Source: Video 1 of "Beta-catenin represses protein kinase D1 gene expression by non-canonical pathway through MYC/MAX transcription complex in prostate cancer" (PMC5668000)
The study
The authors examine how beta-catenin and the transcription factors MYC and MAX relate to PrKD1 expression in human prostate cancer cell lines, and test a MYC/MAX dimerization inhibitor on cell behaviour.

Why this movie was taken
It is one of two scratch wound (migration) movies of C4-2 cells, a more invasive derivative of LNCaP with low PrKD1 expression. One movie is with MYC inhibitor (10058-F4, 100 µM), the other untreated. File order suggests this is the inhibitor-treated one, but no label in the frames shown confirms the treatment. Cells were seeded at 20,000 per well in a 96-well plate and scratched with a wound maker. Single panel, greyscale, label-free images from an IncuCyte ZOOM; no fluorescent marker. Scans about every 2 h; printed clock runs from day 0, 0:00 to day 1, 18:55. Field 1.70 x 1.27 mm; scale bar 300 µm.

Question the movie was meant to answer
How do the cells and the cell-free gap change over about 43 h after scratching, in this treatment condition?

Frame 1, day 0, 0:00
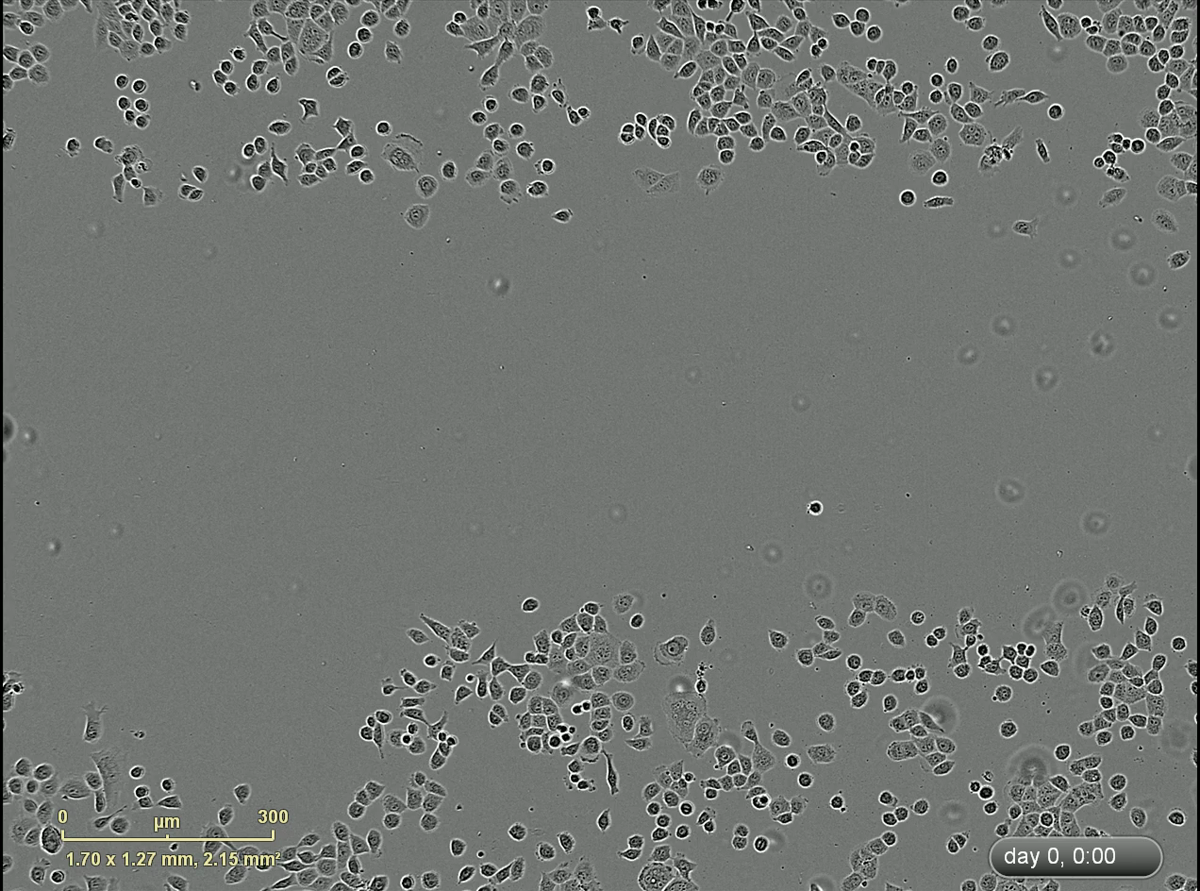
C4-2 cells are androgen-independent, more invasive descendants of LNCaP prostate carcinoma cells. They attach to the plastic through integrins, crawl by pushing out actin-driven lamellipodia, and hold to neighbours loosely through cadherin junctions. Scratching gives the cells at the edge free space on one side. They can fill it by crawling in, by spreading, or by dividing behind the edge, and gap width alone cannot separate these. The movie probably tests what happens when 10058-F4 keeps MYC from pairing with MAX, which MYC needs to bind its target genes. The study links this pair to PrKD1, a kinase that in other work restrains cancer cell motility and strengthens prostate cancer cell contacts (PMC3327669), but MYC also drives growth and division, so the drug could act on either. No label here confirms treatment.

At time zero the cells have only just been scratched. A gap of about 600 µm, widening to more than 800 µm where the lower-left population is sparse, is almost empty apart from one small round cell, which could be mitotic or poorly attached. The margins are not continuous sheets: small islands of flat, polygonal cells in contact sit among many compact, rounded single cells, which are probably weakly spread, recently disturbed or, in a few cases, mitotic. A few edge cells are elongated, but no advancing front has formed. With this patchy density, closure would depend largely on individual cells and small clusters.

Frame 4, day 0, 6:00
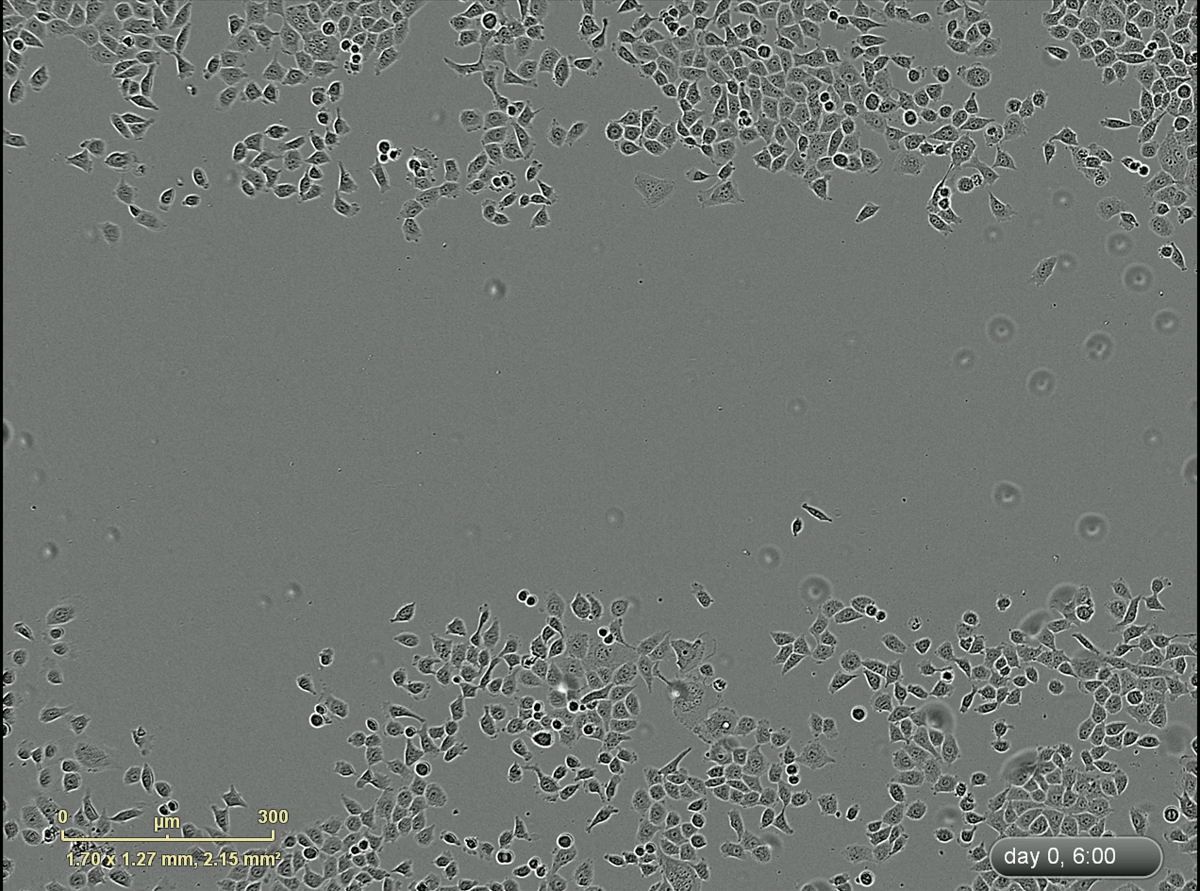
The cells are recovering from the scratch by regaining adhesion and spreading, while division continues. Many compact, rounded cells have flattened into polygons or spindles, probably as integrin contacts mature and actin pushes out lamellipodia. The islands join into larger patches, so part of the denser cover, up from about 25% to 33% of the field, is cell area rather than new cells.

The lone round cell in the gap proves to be mitotic: by 2:00 it is a pair, by 4:00 the daughters are spreading, and by 6:00 they have separated as two elongated cells. Other bright pairs near the edges also look like fresh divisions. If the inhibitor is present, it has not stopped division; cells past S phase could probably finish without new MYC output.

Closure is small. Most of the margin has gained only tens of micrometres, through single cells and loose clusters, with larger gains only in the sparse bay of the lower margin.

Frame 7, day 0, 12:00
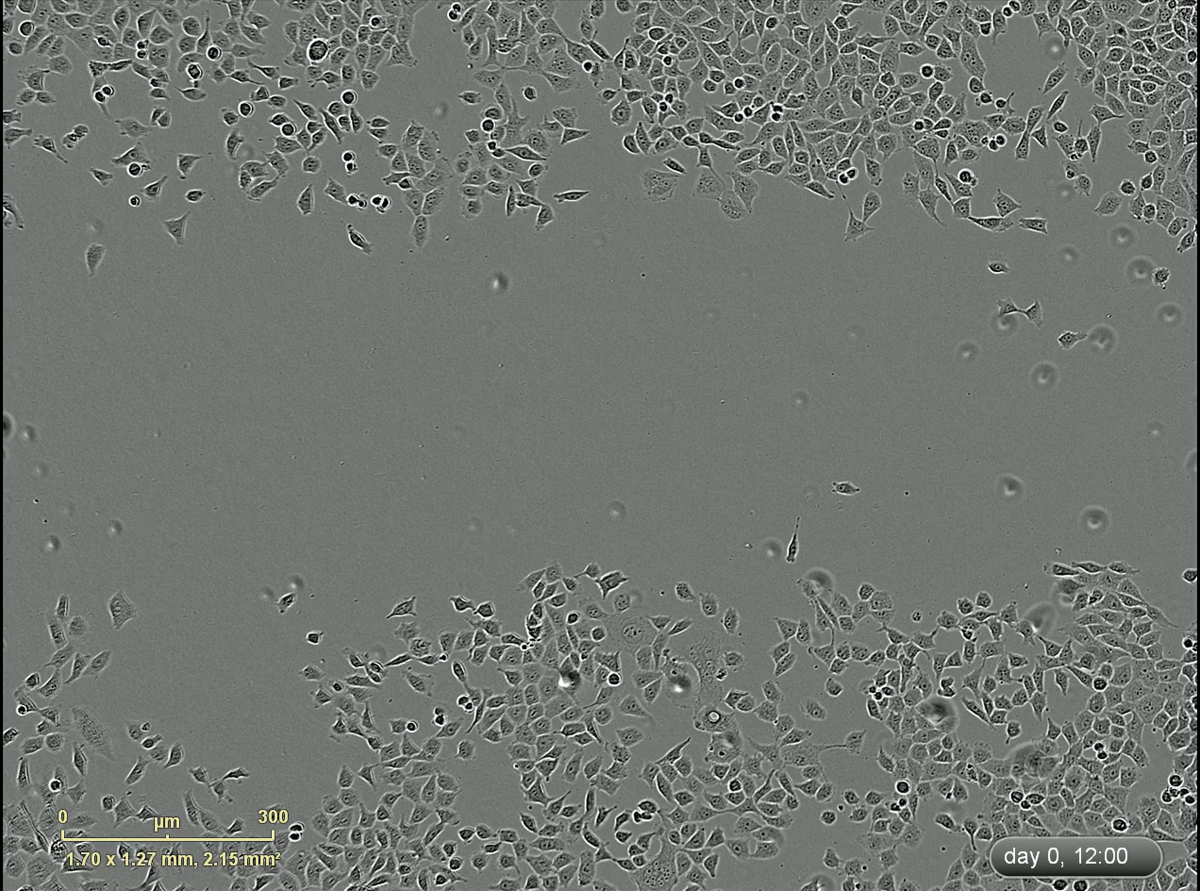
The population is thickening behind the edge more than it is invading the gap. Spreading cells close bare patches inside both margins and join islands into near-continuous sheets. Rounded pairs, and a few neighbouring doublets, keep appearing at new sites between scans, so division probably supplies much of this cover. If 10058-F4 was added at the scratch, some of these cells would have been in S phase then, so the drug has not blocked cycle progression outright; arrest in G1, which it causes in ovarian cancer cells (PMC4160551), remains possible.

Both margins advance by similar small amounts, about 15 to 35 µm in six hours. At the lower right edge, spindle cells line up along the gap rather than pointing into it, unlike the leader cells of many epithelia. The two daughters in the gap stay motile but wander: they reorient, end up over 100 µm apart, and make little net progress. Several cells now lie ahead of the upper right margin, two joined by a thin process, but whether they are sisters is unclear.

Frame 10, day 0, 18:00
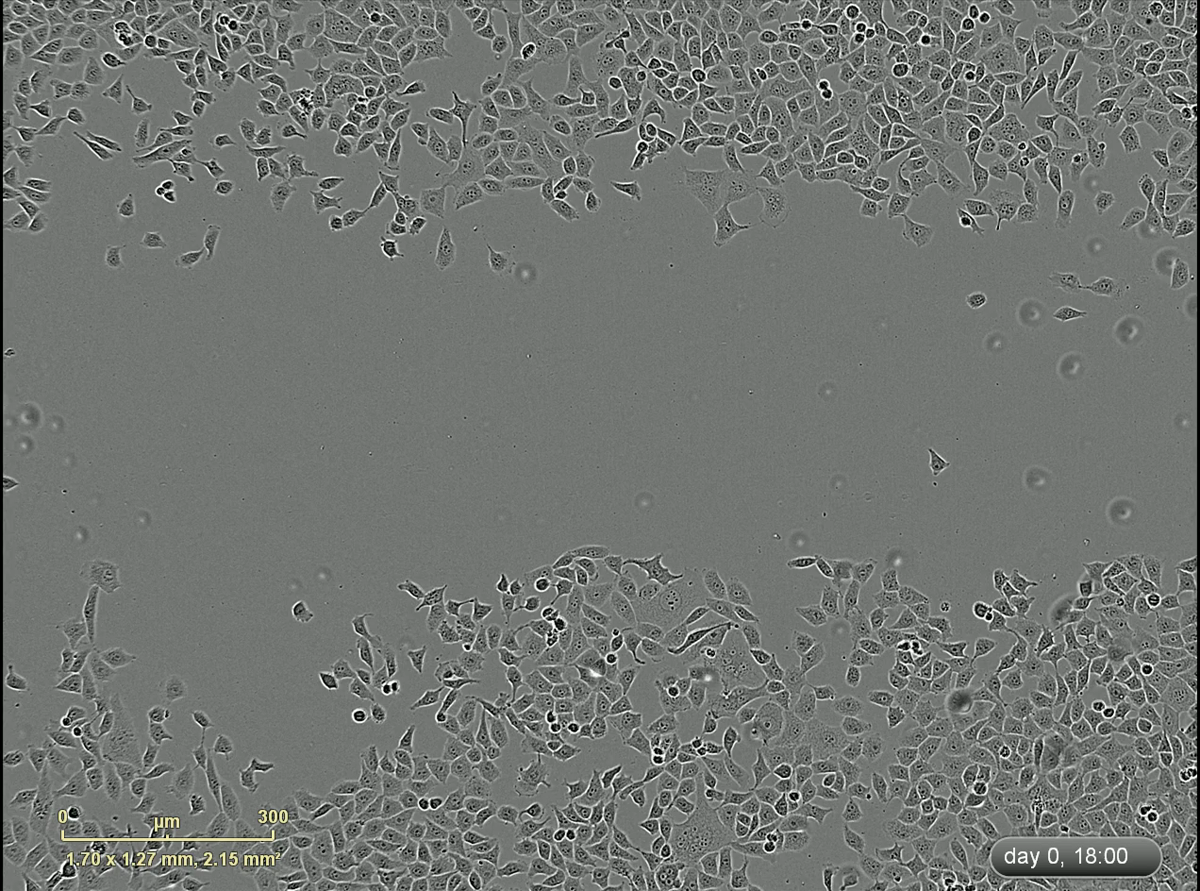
The cells are motile and still dividing, but few head into the gap, so the population packs its own territory faster than it crosses. Bare patches inside both margins largely fill, and bright rounded cells and doublets keep appearing at new sites, so division probably still contributes. The main margins gain only up to a few tens of micrometres.

The two sisters in the gap show the motility best. One drops back to join the lower margin by 16:00; the other goes from spindle to triangular while travelling about 95 µm, mostly along the gap and slightly toward the upper margin. Protrusion and retraction therefore work in both, but only one stays in open space. At upper right, forward cells form a stretched chain by 16:00, which by 18:00 has collapsed into a linked pair and a separate cell lying along the gap, no farther forward. The spindle row I noted at lower right was transient, giving way to polygonal cells.

A few granular, fragmented-looking clusters within the margins may be dying cells, but similar ones appear in the untreated movie. There the gap narrows faster over these 18 h, by about 270 µm against 120 µm here along the right half of the field. That population started denser, though, and cell cover grows by a similar factor in both, 1.8-fold here and 1.7-fold untreated, so a drug effect is not yet separable from density.

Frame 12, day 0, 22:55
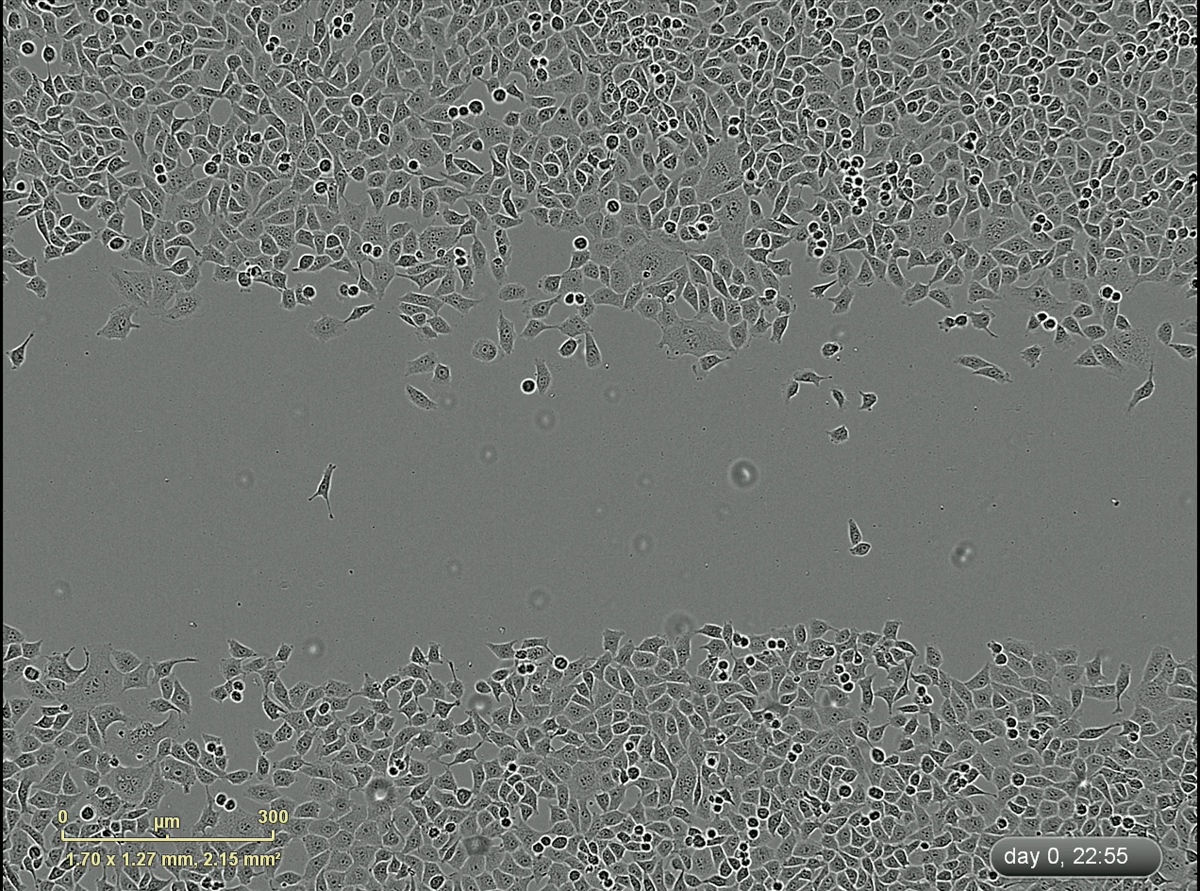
Until 19:48 the margins hardly move, while the sister in the gap turns from triangular to spindle-shaped and travels about 50 µm, partly toward the upper margin. It trails a beaded thread that is probably a retraction fibre left where adhesions release slowly.

At 22:55 the view has slid about 830 µm along the same scratch and about 130 µm across it, so the right half of the earlier field is now the left half and the rest is newly seen. The same pair of large flat cells sits at the upper margin, and the sister is still there: it is the isolated spindle cell, now about 50 µm nearer the upper margin and trailing a new thread. In this shared stretch the gap narrows from about 470 to 435 µm in three hours, by forward cells and margin together. The sparse upper-left area and lower-left bay have simply left the view, so the jump in overall density is not growth.

The newly seen cells are densely packed, with only scattered cells ahead of them. Many bright round cells and tight doublets suggest active mitosis, though handling could also round cells. The touching pair in the gap lies in this new stretch, so it is not related to the earlier sister; it may be recent daughters.

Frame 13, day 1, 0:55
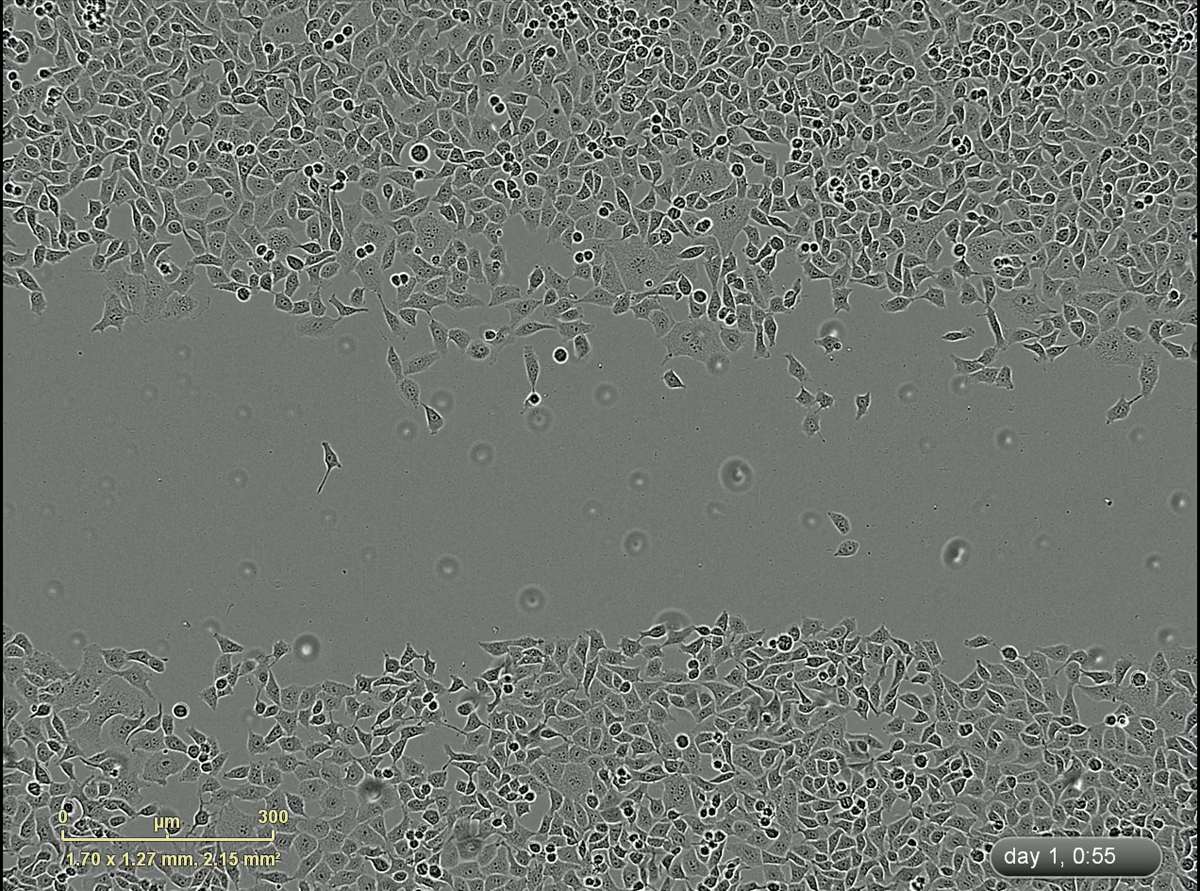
The cells are still crawling and dividing while the gap narrows very little. Several bright doublets near the upper margin have flattened or separated, while rounded cells and doublets appear at other sites. This fits ongoing mitosis and re-spreading, although recovery from handling could explain some of the flattening. The touching pair in the gap has separated to about 40 µm and both cells have spread, which supports recent daughters.

Along the upper margin, loose chains and clusters reach a few tens of micrometres farther in places. At the far right, a forward cell is linked to the one behind by a thin process, either an adhesion or a retraction fibre. The large, flat cells at this edge hardly move, so smaller cells do most of the exploring. The isolated spindle cell, the sister born in the gap on day 0, travels another 40 µm toward the upper margin, trailing a thread. It has now kept this general heading since about 18:00, so a single cell here can hold its polarity for hours. The lower margin is nearly static.

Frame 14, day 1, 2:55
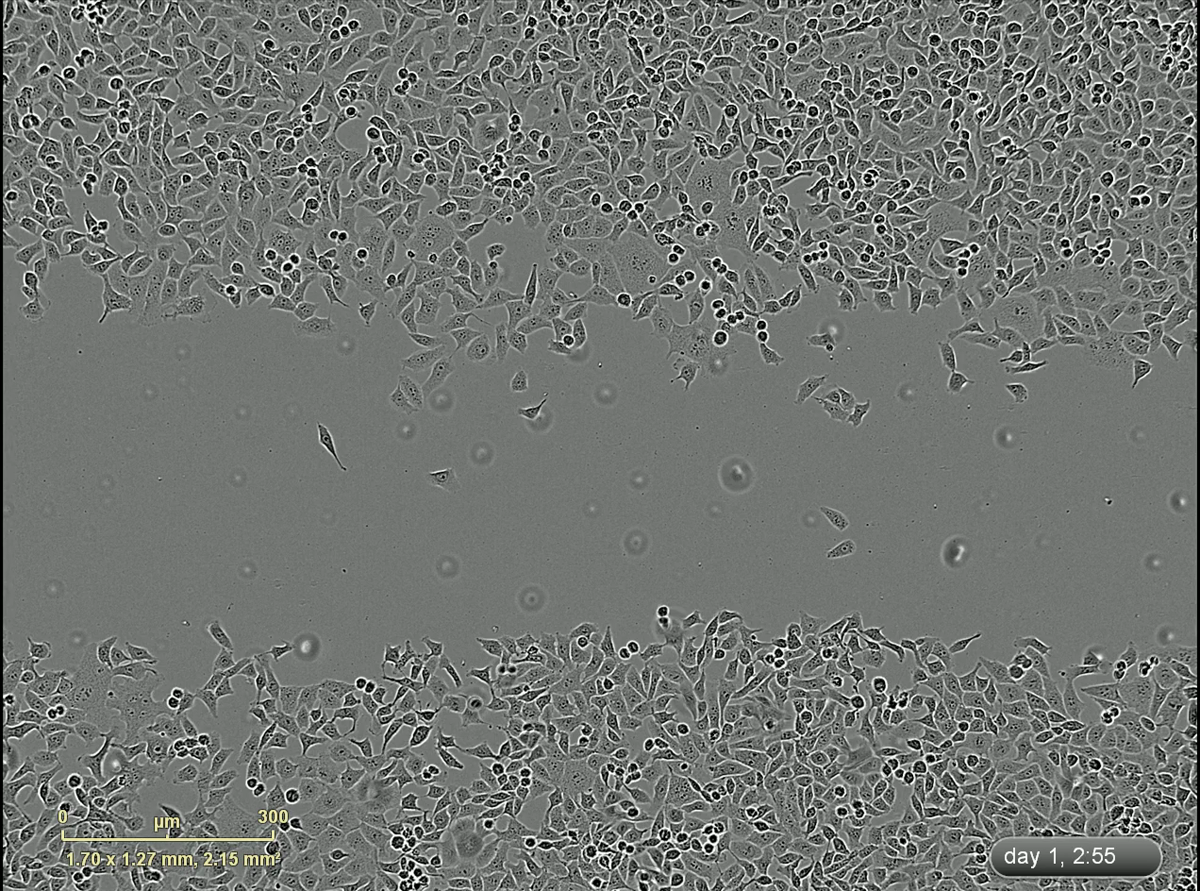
The cells behind the upper margin are dividing steadily, while those ahead of it trade places without building a front. Beside a large flat cell at the centre of this margin, bright round cells and tight doublets have gathered where mostly flattened cells lay two hours earlier, which probably reflects several mitoses close together. Cells dividing at 27 h probably entered S phase after scratching. So if 10058-F4 was present throughout, a complete G1 arrest now looks unlikely.

Cell contacts ahead of the margin are reversible. Four loosely chained cells and a nearby single cell draw into a closer group, probably through weak cadherin adhesion, while a chain to their right rearranges and partly breaks up. Farther left, the tip cell of another chain has probably detached and crawled about 85 µm into the gap. The isolated spindle cell swings its tail around but moves only about 20 µm, and the presumed sisters barely move. Both main margins are nearly static.

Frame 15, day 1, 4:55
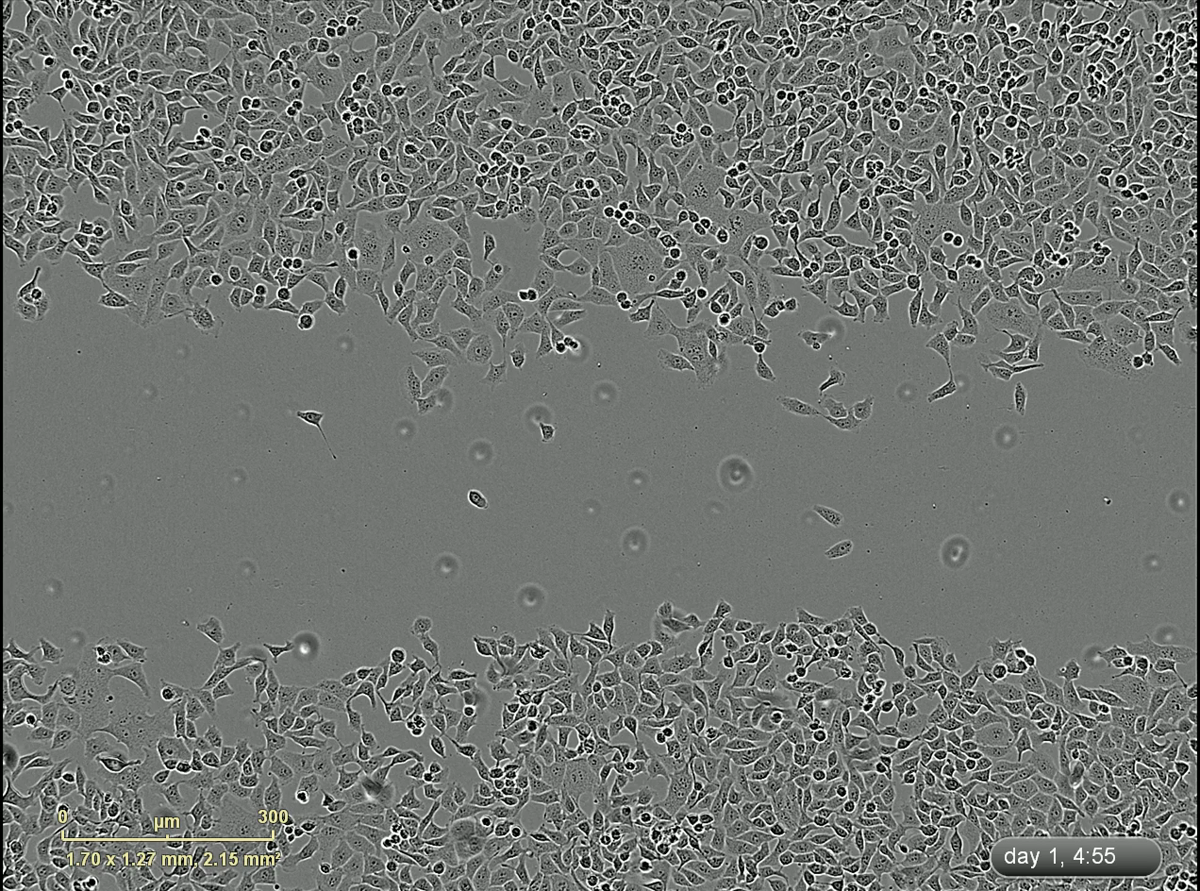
The cells keep exploring without building a front, and the main margins are again nearly static. The four-cell group rearranges: an outer cell stretches and touches it by a thin process, three stay compact, and one now lies apart. I cannot tell which cell left, but it fits adhesion too weak to hold a migrating cluster. Farther right, a forward cell lengthens yet stays tethered to the cell behind. At the lower margin, a spindle cell that pointed into the gap is no longer there, having probably rejoined the edge.

Two cells in the gap move about 35 and 55 µm away from the upper margin; the farther one becomes compact and bright-edged, perhaps before mitosis or after loosening its adhesion. The isolated spindle cell keeps on toward that margin, about 45 µm in two hours, drawing out a tail about 50 µm long. The presumed sisters stay put.

Beside the large flat cell, several round cells and doublets have flattened, strengthening the mitosis reading, while others appear along both margins.

